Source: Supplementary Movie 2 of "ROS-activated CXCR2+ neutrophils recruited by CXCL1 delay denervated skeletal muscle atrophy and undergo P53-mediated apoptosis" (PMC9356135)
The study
The authors cut the sciatic nerve of one hind leg in adult male mice, so that the gastrocnemius (calf) muscle loses its nerve supply without being injured directly. They ask whether neutrophils have any part in what then happens in the muscle.

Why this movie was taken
It is one of a series of live recordings at successive times after the nerve cut; this one is labelled Den(2-3h), meaning 2 to 3 h after denervation. The exposed gastrocnemius of an isoflurane-anaesthetised mouse (apparently wild type) is filmed by spinning-disk confocal intravital microscopy. Red is anti-PECAM-1 antibody, marking blood vessel walls; blue is anti-Ly6G antibody, marking neutrophils. Single panel. A fixed yellow arrow is drawn on the frames; its meaning is not given for this movie. The frame interval is not stated. Scale bar 10 µm.

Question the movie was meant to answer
At this time after the nerve cut, are neutrophils present in or around the vessels of the muscle, and if so, how do they behave?

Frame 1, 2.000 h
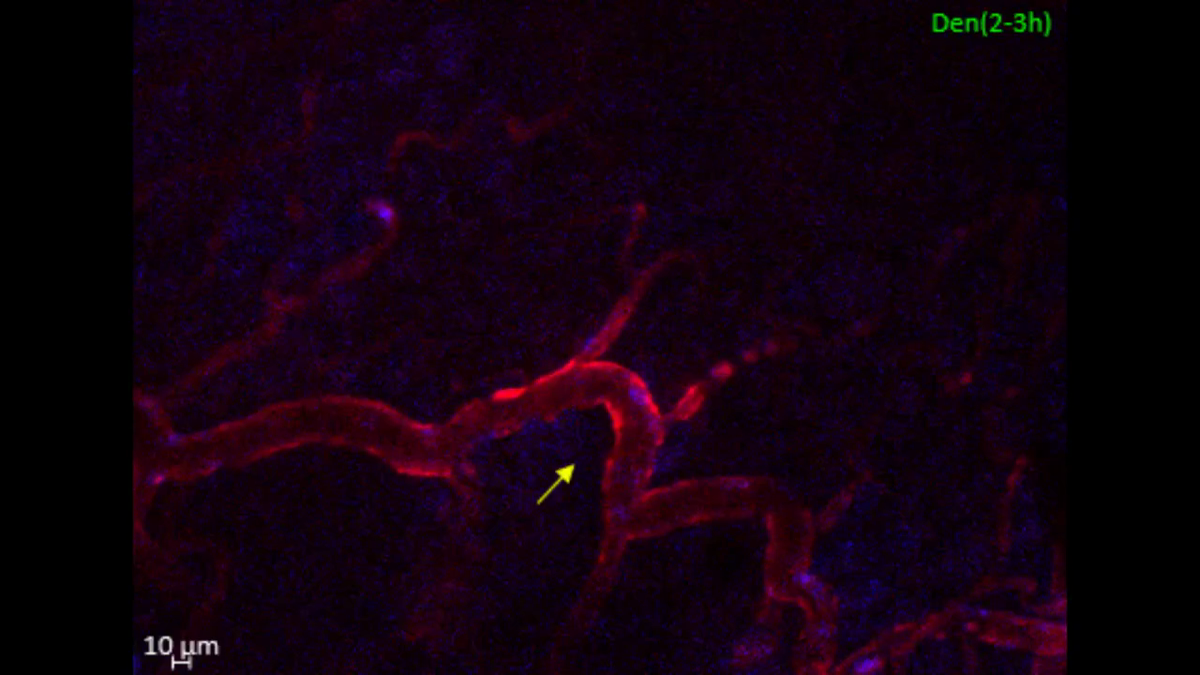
The gastrocnemius microcirculation supplies muscle fibres that lost their nerve 2 to 3 h ago but were not themselves cut. PECAM-1, concentrated where endothelial cells meet, outlines a winding vessel roughly 25-30 µm wide that gives off finer branches, some of them capillary-sized; the unlabelled muscle fibres lie in the dark spaces between. The width and tortuosity would suit a venule, but a still frame shows no flow direction, so an arteriole is not excluded.

In other tissues, neutrophils normally pass through such vessels in the blood. When venular endothelium is activated, selectins make them roll, and chemokines then switch on integrins that hold them firmly, so that they can crawl and sometimes exit. The experiment asks whether loss of innervation alone starts any of these steps.

At this moment neutrophils are present but sparse. A few compact Ly6G-positive spots, about cell-sized, lie within or against vessels: at the outer wall of the sharp bend, at the base of a side branch, in a narrow vessel farther off and in the downstream or upstream segments beyond the bend. The fine Ly6G speckle across the muscle is probably background. No clear neutrophil lies outside a vessel, and only later frames can separate adherent cells from passing ones.

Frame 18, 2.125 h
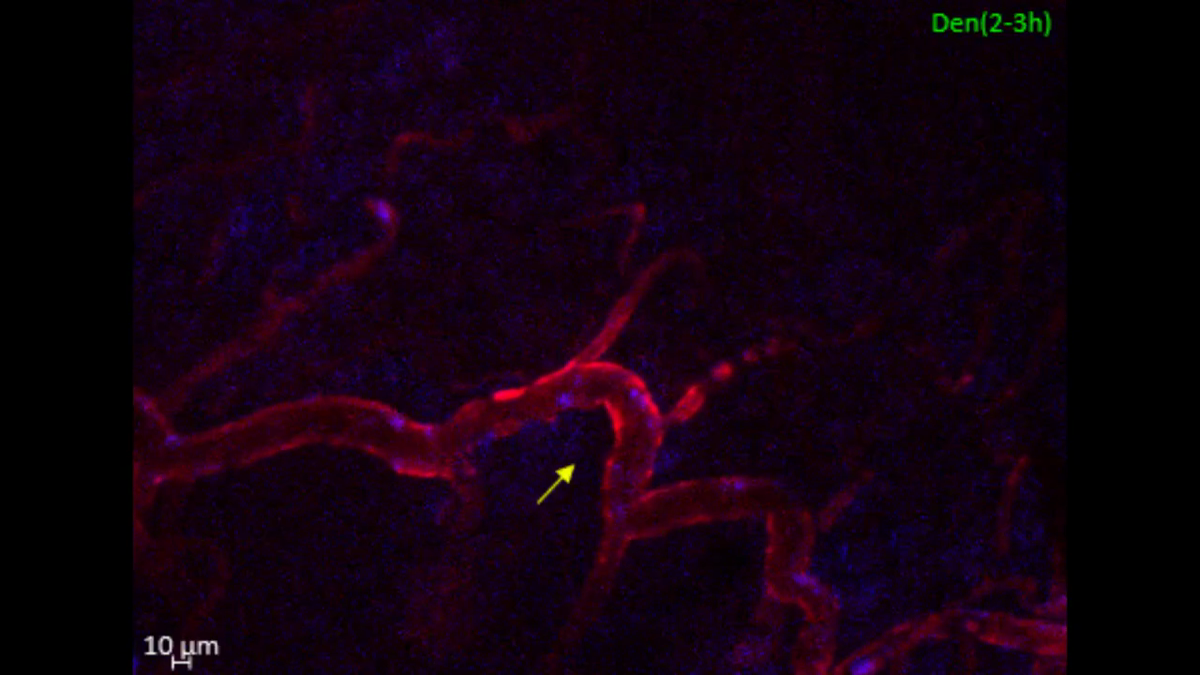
Neutrophils are now interacting with the vessel wall, and two of them can be followed along it. From about 2.04 h two compact Ly6G-positive cells come up the far descending segment one behind the other, pass along the horizontal limb, cross the junction and round the bend. By 2.125 h the leader has passed the narrow neck beyond the bend into the straight segment, and the follower lies on the inner wall just past the apex. Both always move the same way, mostly by 20-35 µm per view and with the follower slowing around the junction. Free-flowing cells would rarely show as compact, trackable spots, so these are probably rolling, which would fit early endothelial activation, though selectins and integrins are not imaged.

Others hold their place: those at the outer wall of the bend, on the horizontal limb, in the descending segment and in the distant narrow vessel stay almost fixed, as expected of firm adhesion, although a cell in so narrow a vessel could simply be lodged. The neutrophil at the base of the upper side branch creeps about 14 µm down toward the main vessel and fades by about 2.07 h. Its path toward the wider vessel modestly favours a venule.

No clear neutrophil has exited, and the PECAM-1 outline is unchanged.

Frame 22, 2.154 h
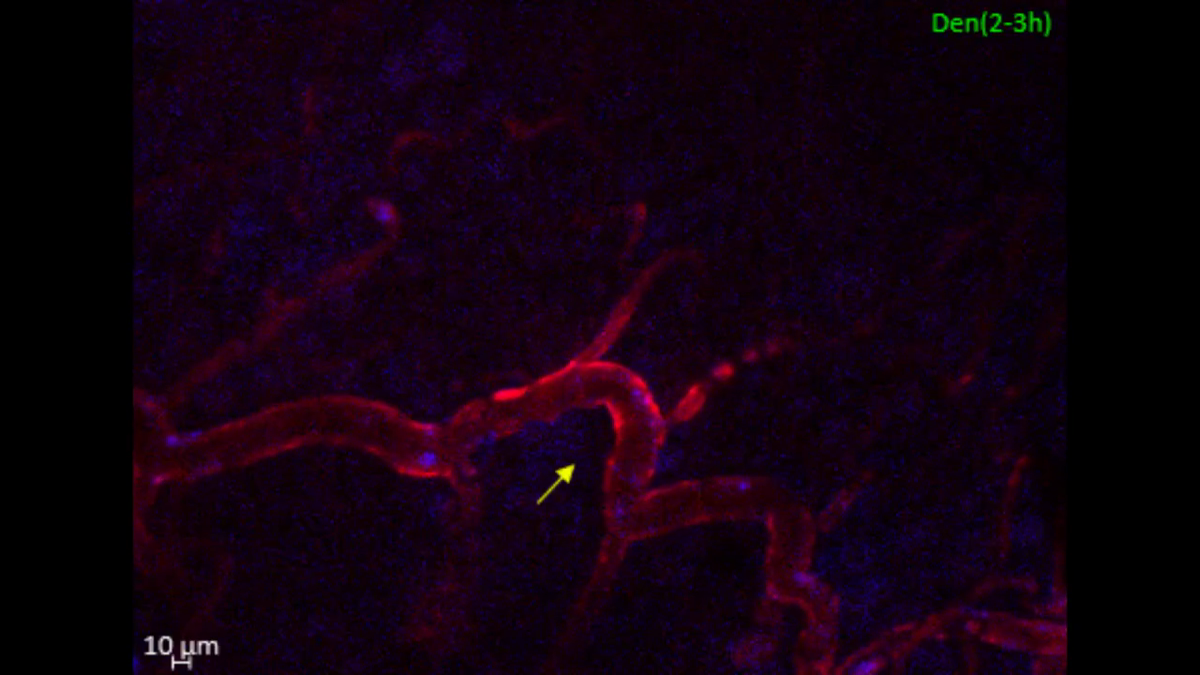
Two neutrophils are now clearly travelling along the endothelium in the same direction. The Ly6G-positive cell at the inner wall just before the bend moves away from the bend, past the constriction and into the wider straight segment, covering roughly 75 µm in four fairly even steps. It dims midway, probably by leaving the focal plane, so its identity there rests on the consistent path. Ahead of it, the leader crosses the straight segment, faint at first and then clear, advancing about 110 µm and reaching the downstream branch point by 2.154 h. Steady one-way travel suggests rolling, in which selectin bonds form at the front and break at the rear as blood pushes the cell; the frame interval is uncertain, so fast crawling is not excluded. If they are rolling, blood flows from the bend toward the straight segment, and with the earlier side-branch cell also heading into this vessel, converging flow strengthens the case for a venule.

Meanwhile, neutrophils at the outer wall of the bend, at the constriction and in the limb beyond stay put, consistent with integrin-mediated arrest. Rolling-like and stationary cells therefore coexist, with none clearly outside the vessel.

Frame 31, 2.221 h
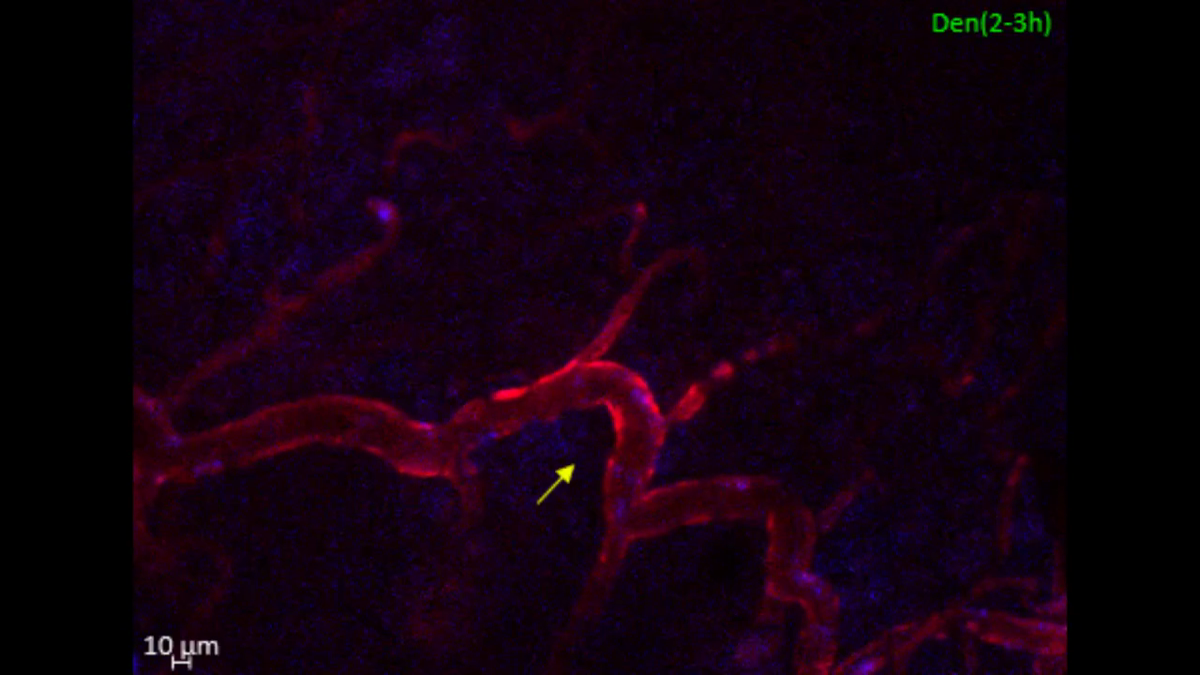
The neutrophil travelling along the main vessel does not arrest near the constriction, and it is carried on downstream. From the wall beside the constriction this Ly6G-positive cell moves about 13 µm by 2.162 h and becomes very faint. What is probably the same cell then reappears farther along the straight segment at 2.176 h and at the downstream branch point at 2.184 h, a further 115 µm or so in three views. Its longer steps suggest that its bonds to the endothelium loosened, or that local flow is faster there, and its onward path inside the vessel argues against exit. Its continued one-way movement supports rolling.

As it passes, Ly6G signal on the lower wall near the branch point, diffuse until then, sharpens into an elongated spot and stays, perhaps an adherent cell spreading or one newly held. After that, no traveller is seen for the rest of the interval.

The other neutrophils keep their places: on the opposite wall of the constriction, at the outer wall of the bend, in the limb beyond and in the distant narrow vessel. Holding position in a perfused vessel would need stronger bonds, probably integrin-mediated, although the narrow-vessel cell may be lodged. No neutrophil has clearly entered the tissue, and the PECAM-1 outline remains intact.

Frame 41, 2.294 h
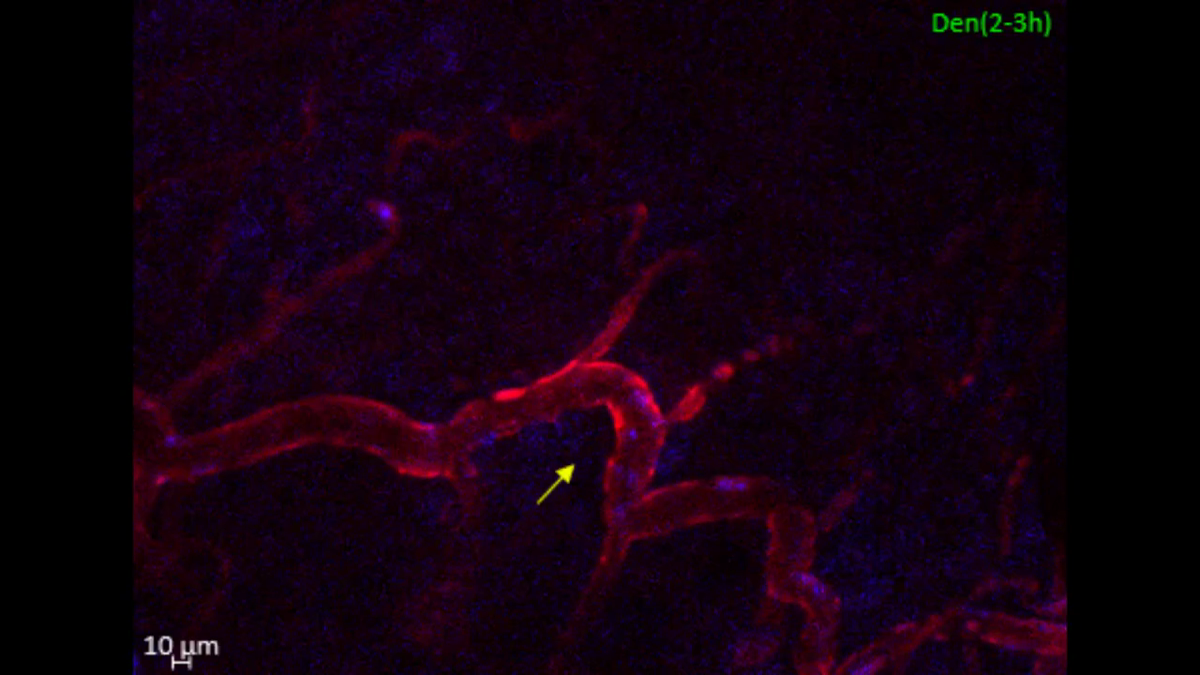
Wall-interacting neutrophils keep arriving through the limb beyond the bend, and here two of them appear to come to rest. Two compact Ly6G-positive cells appear in the far descending segment around 2.243 h. By 2.257-2.265 h one cell has settled on the wall of the horizontal limb, about 8 µm from the neutrophil already held there, and the pair then stays resolved as two spots. This is probably one of the two arrivals, so the lengthened signal on that wall is a second cell and not the first one spreading.

Another cell, probably the other arrival, lies farther along the limb at 2.265 h, reaches the side-branch junction at 2.272 h and moves toward the bend, covering roughly 45 µm by 2.294 h. Its last step is only about 10 µm, so it may be slowing. Its heading matches the earlier travellers', which supports blood-driven rolling, probably selectin-mediated, with integrins taking over where a cell stops.

Neutrophils at the outer bend, in the descending segment and in the distant narrow vessel remain fixed. None has clearly left the vessels.

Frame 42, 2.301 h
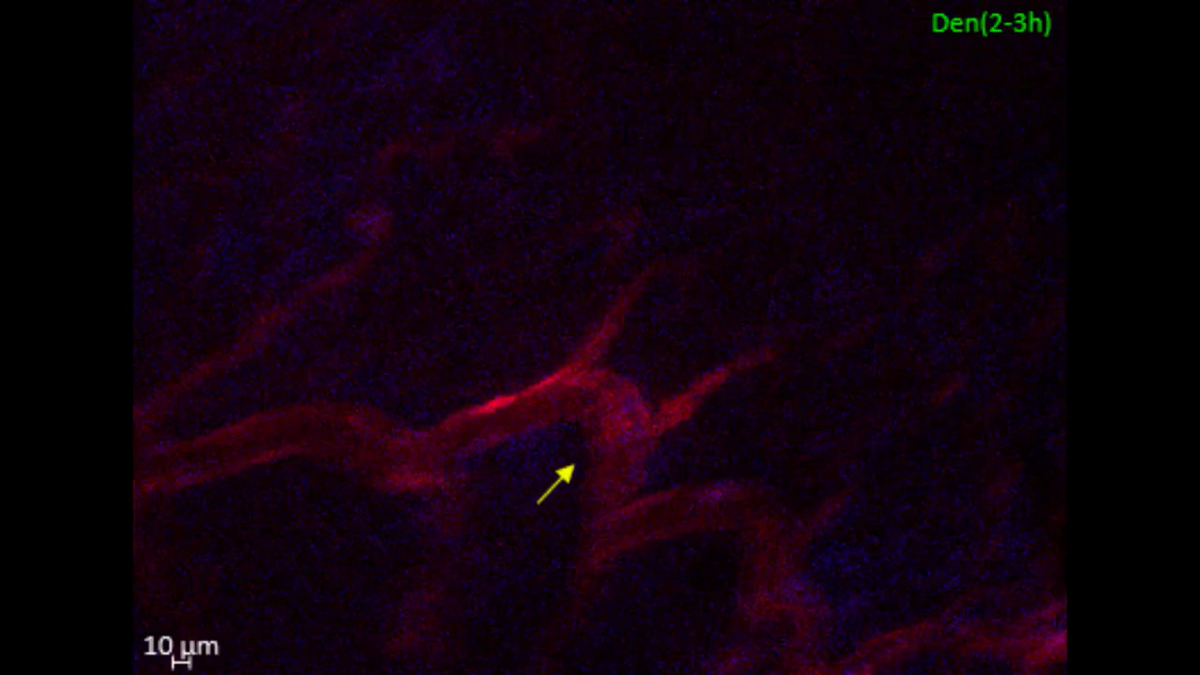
The muscle itself is moving here, most likely carried passively by a breath or a shift of the limb. All the vessels are displaced together and smeared along one diagonal, while vessel walls running parallel to that diagonal, such as the one leading into the upper side branch, stay fairly crisp. A nerve-driven twitch is unlikely because the sciatic supply is cut, and in other denervated muscles spontaneous fibrillation usually starts days later.

The fading of PECAM-1 at the walls and of the compact Ly6G spots therefore reflects motion blur, not endothelial junctions opening or neutrophils detaching. Weak Ly6G signal persists in the distant narrow vessel, near the outer bend and on the horizontal limb, so those neutrophils have probably stayed attached. The cell moving toward the bend can no longer be followed, and whether it rolled on, arrested or was released is unknown. This moment gives no evidence of exit into the muscle.

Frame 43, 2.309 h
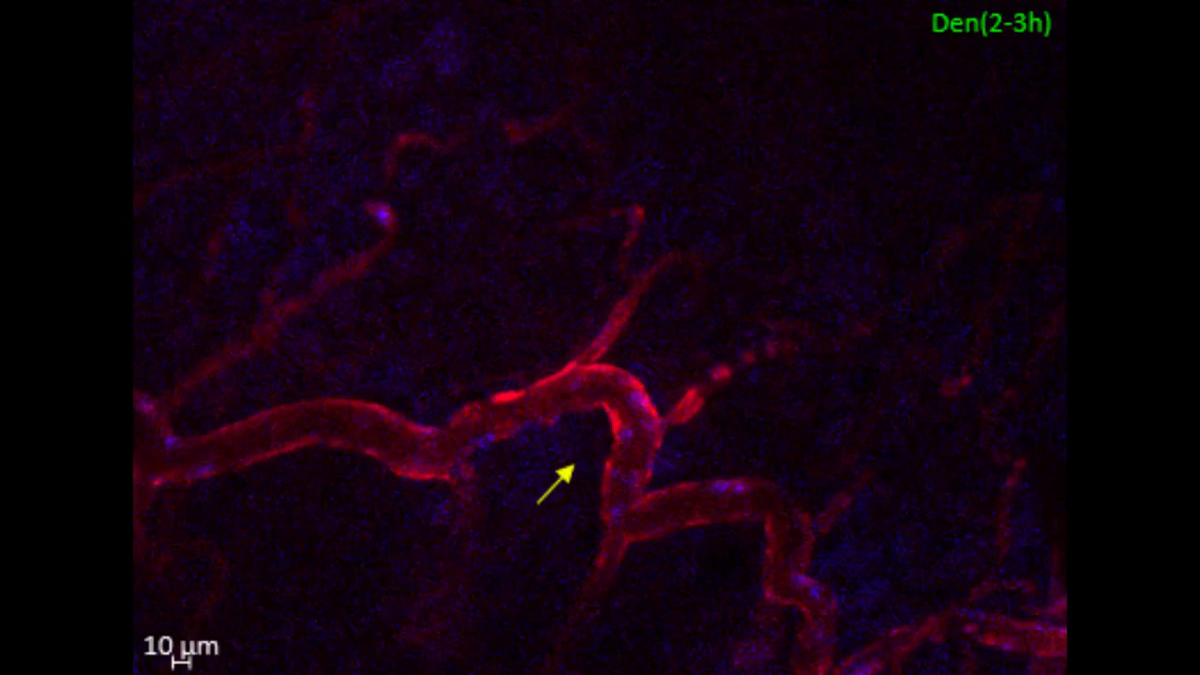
The attached neutrophils have held on through the muscle movement. As the tissue settles back, Ly6G-positive cells reappear at the outer wall of the bend, as a pair on the horizontal limb, in the descending segment and in the distant narrow vessel, all close to their earlier places. The faint one at the side-branch junction is also still there. This supports firm, probably integrin-mediated arrest, with lodging still possible in the narrow vessel. PECAM-1 again outlines continuous walls, confirming that its fading was motion blur and not junctions opening.

A compact neutrophil also lies within the vessel just below the bend, within a few micrometres of where the cell heading for the bend was last seen. It is therefore probably that same cell, now nearly stopped, because continued rolling at its earlier pace would have carried it some 20-40 µm on. The blurred view between leaves a small chance of a replacement.

Ly6G signal at the constriction lies along the wall where PECAM-1 is weak, so this view cannot place it inside or outside the endothelium. No neutrophil is clearly in the muscle.

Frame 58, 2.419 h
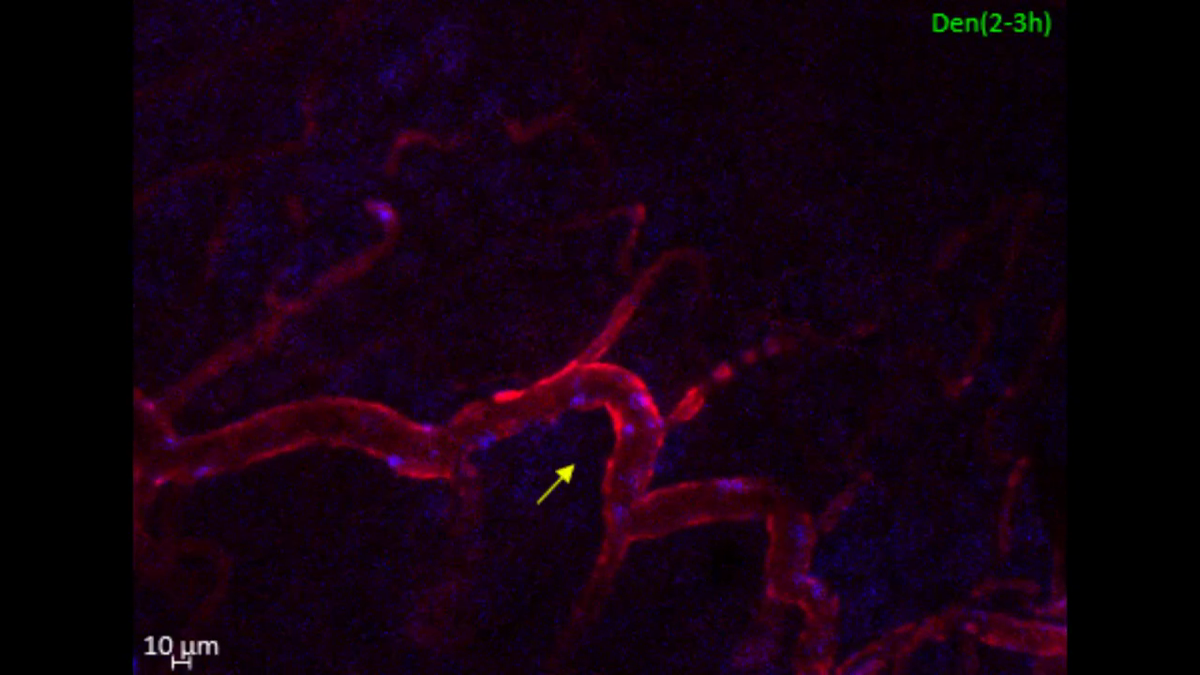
Neutrophils are being added to the vessel wall while others keep passing along it. The Ly6G-positive cell just below the bend stays within a few micrometres of its place for the whole interval, so it has probably arrested, as integrins would allow once chemokines activate them. Another settles in the descending segment at about 2.33 h and also stays. Neutrophils at the outer bend, the pair on the horizontal limb and the one in the distant narrow vessel remain.

Two cells seen at the end are still travelling. One comes from the horizontal limb (about 2.38 h), passes the junction and the arrested cell below the bend, and is on the inner wall past the apex at 2.419 h. The other lies in the small vessel that opens into the lower side of the constriction at 2.404 h, then on the lower wall of the main vessel at 2.412 and 2.419 h, moving away from the bend. That inflow from a smaller vessel means blood converges here, which favours a venule.

The Ly6G signal beside the weakly outlined wall, close to that opening, is brighter than before, perhaps partly through sharper focus since the tissue moved. It has not moved into the muscle. PECAM-1 outlines are unchanged, with no clear exit.

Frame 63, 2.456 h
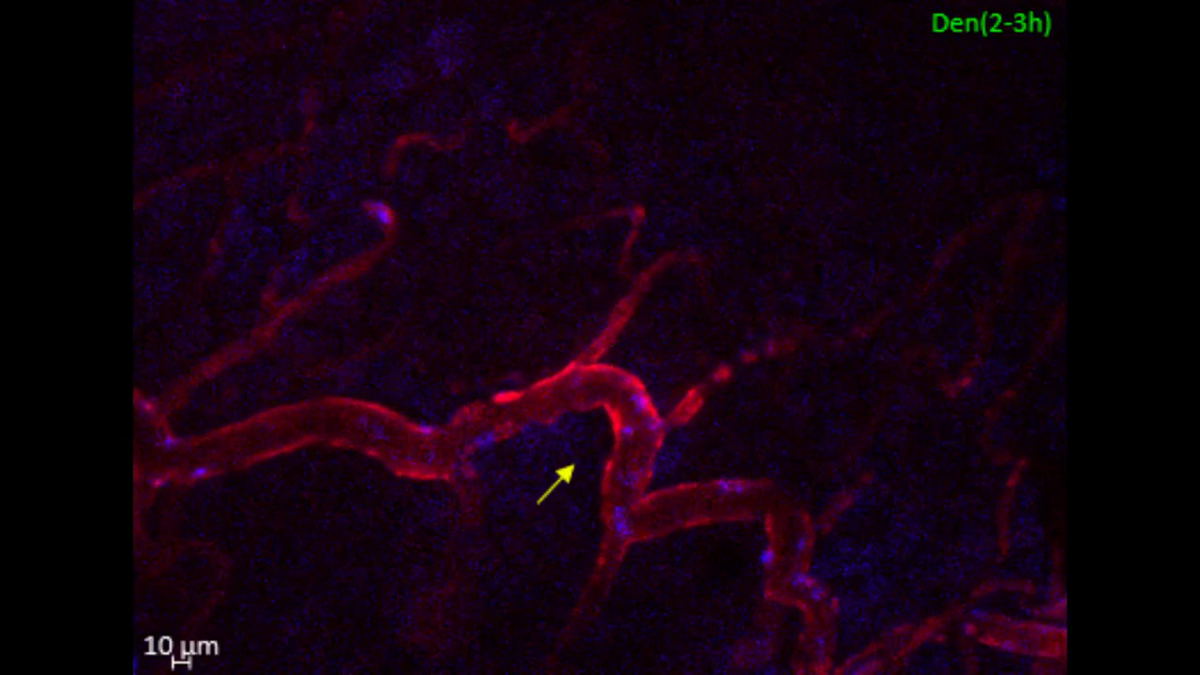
Rolling-like traffic continues past the arrested neutrophils, and neither of the two moving cells is captured. The Ly6G-positive cell at the inner wall before the bend moves away from it in two similar steps, covering about 40 µm by 2.434 h. It is faint at the constriction at 2.441 h, clear again at the start of the straight segment at 2.449 h and faint a little farther on at 2.456 h, so its dimming reflects focus more than release. The cell that entered from the small vessel runs along the lower wall of the straight segment in steps of about 30-35 µm and reaches the downstream branch point by 2.441-2.449 h, faster than the other.

This repeats the earlier direction of travel, supporting blood-driven rolling on short-lived, probably selectin-mediated bonds. Upstream, another neutrophil appears in the horizontal limb near the side-branch junction and at the next view lies against the cell already there, so that the signal becomes longer and brighter. A further cell appears at the wall of the descending segment. Whether either has arrested is unknown.

Neutrophils at the outer bend, just below it and in the distant narrow vessel stay put, and none clearly enters the muscle.

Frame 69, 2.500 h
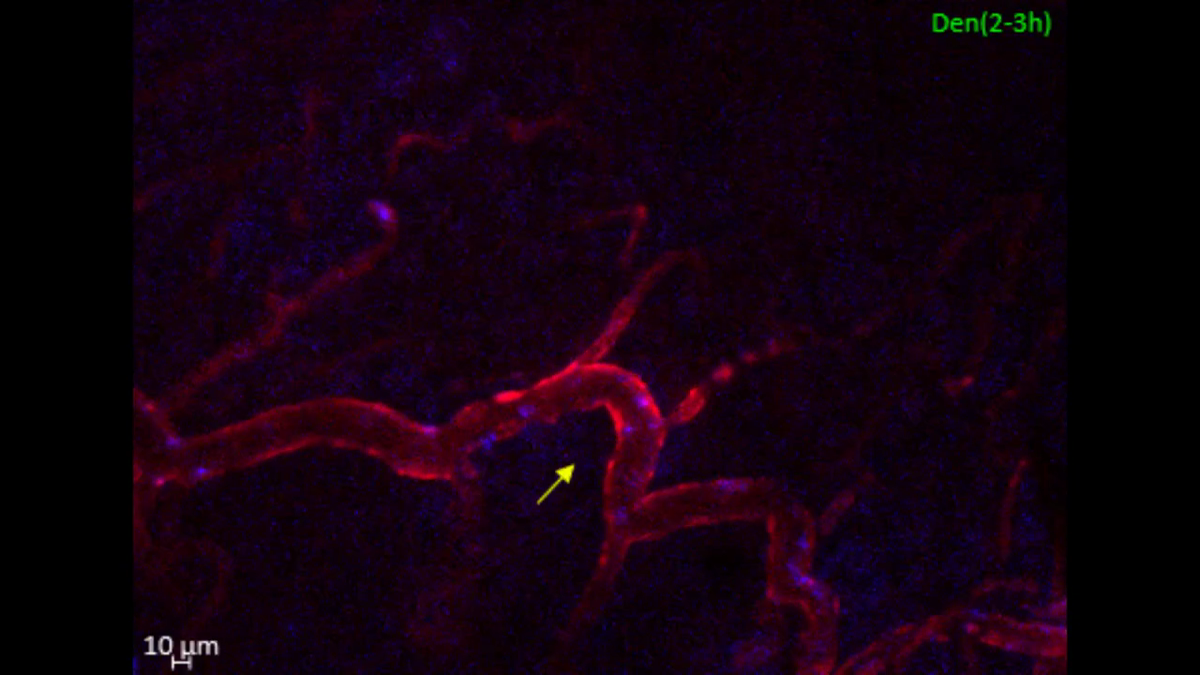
Arrest and transit continue side by side. At the junction, the elongated signal separates into a cell that stays and another that shifts about 15 µm toward the bend, so two cells had met there, a rolling neutrophil passing an adherent one. The mover can then be followed at every view: up past the arrested pair at the bend (2.478 h), around the apex, and into the stretch before the constriction by 2.500 h, about 120 µm in six steps of 10-28 µm. Its unbroken path in the established direction favours blood-driven rolling.

The newcomer on the descending-segment wall did not arrest either. It is gone by 2.463 h, when a Ly6G-positive cell appears in the horizontal limb, possibly the same one, and moves toward the junction over the next two views before being lost.

Neutrophils at the outer bend, just below it and in the distant narrow vessel hold on. Of the pair on the horizontal limb, the one nearer the descending segment is fading while its neighbour stays bright, so it may be letting go. At the constriction, Ly6G signal remains beside the weakly outlined wall without moving outward, so exit is still not shown.

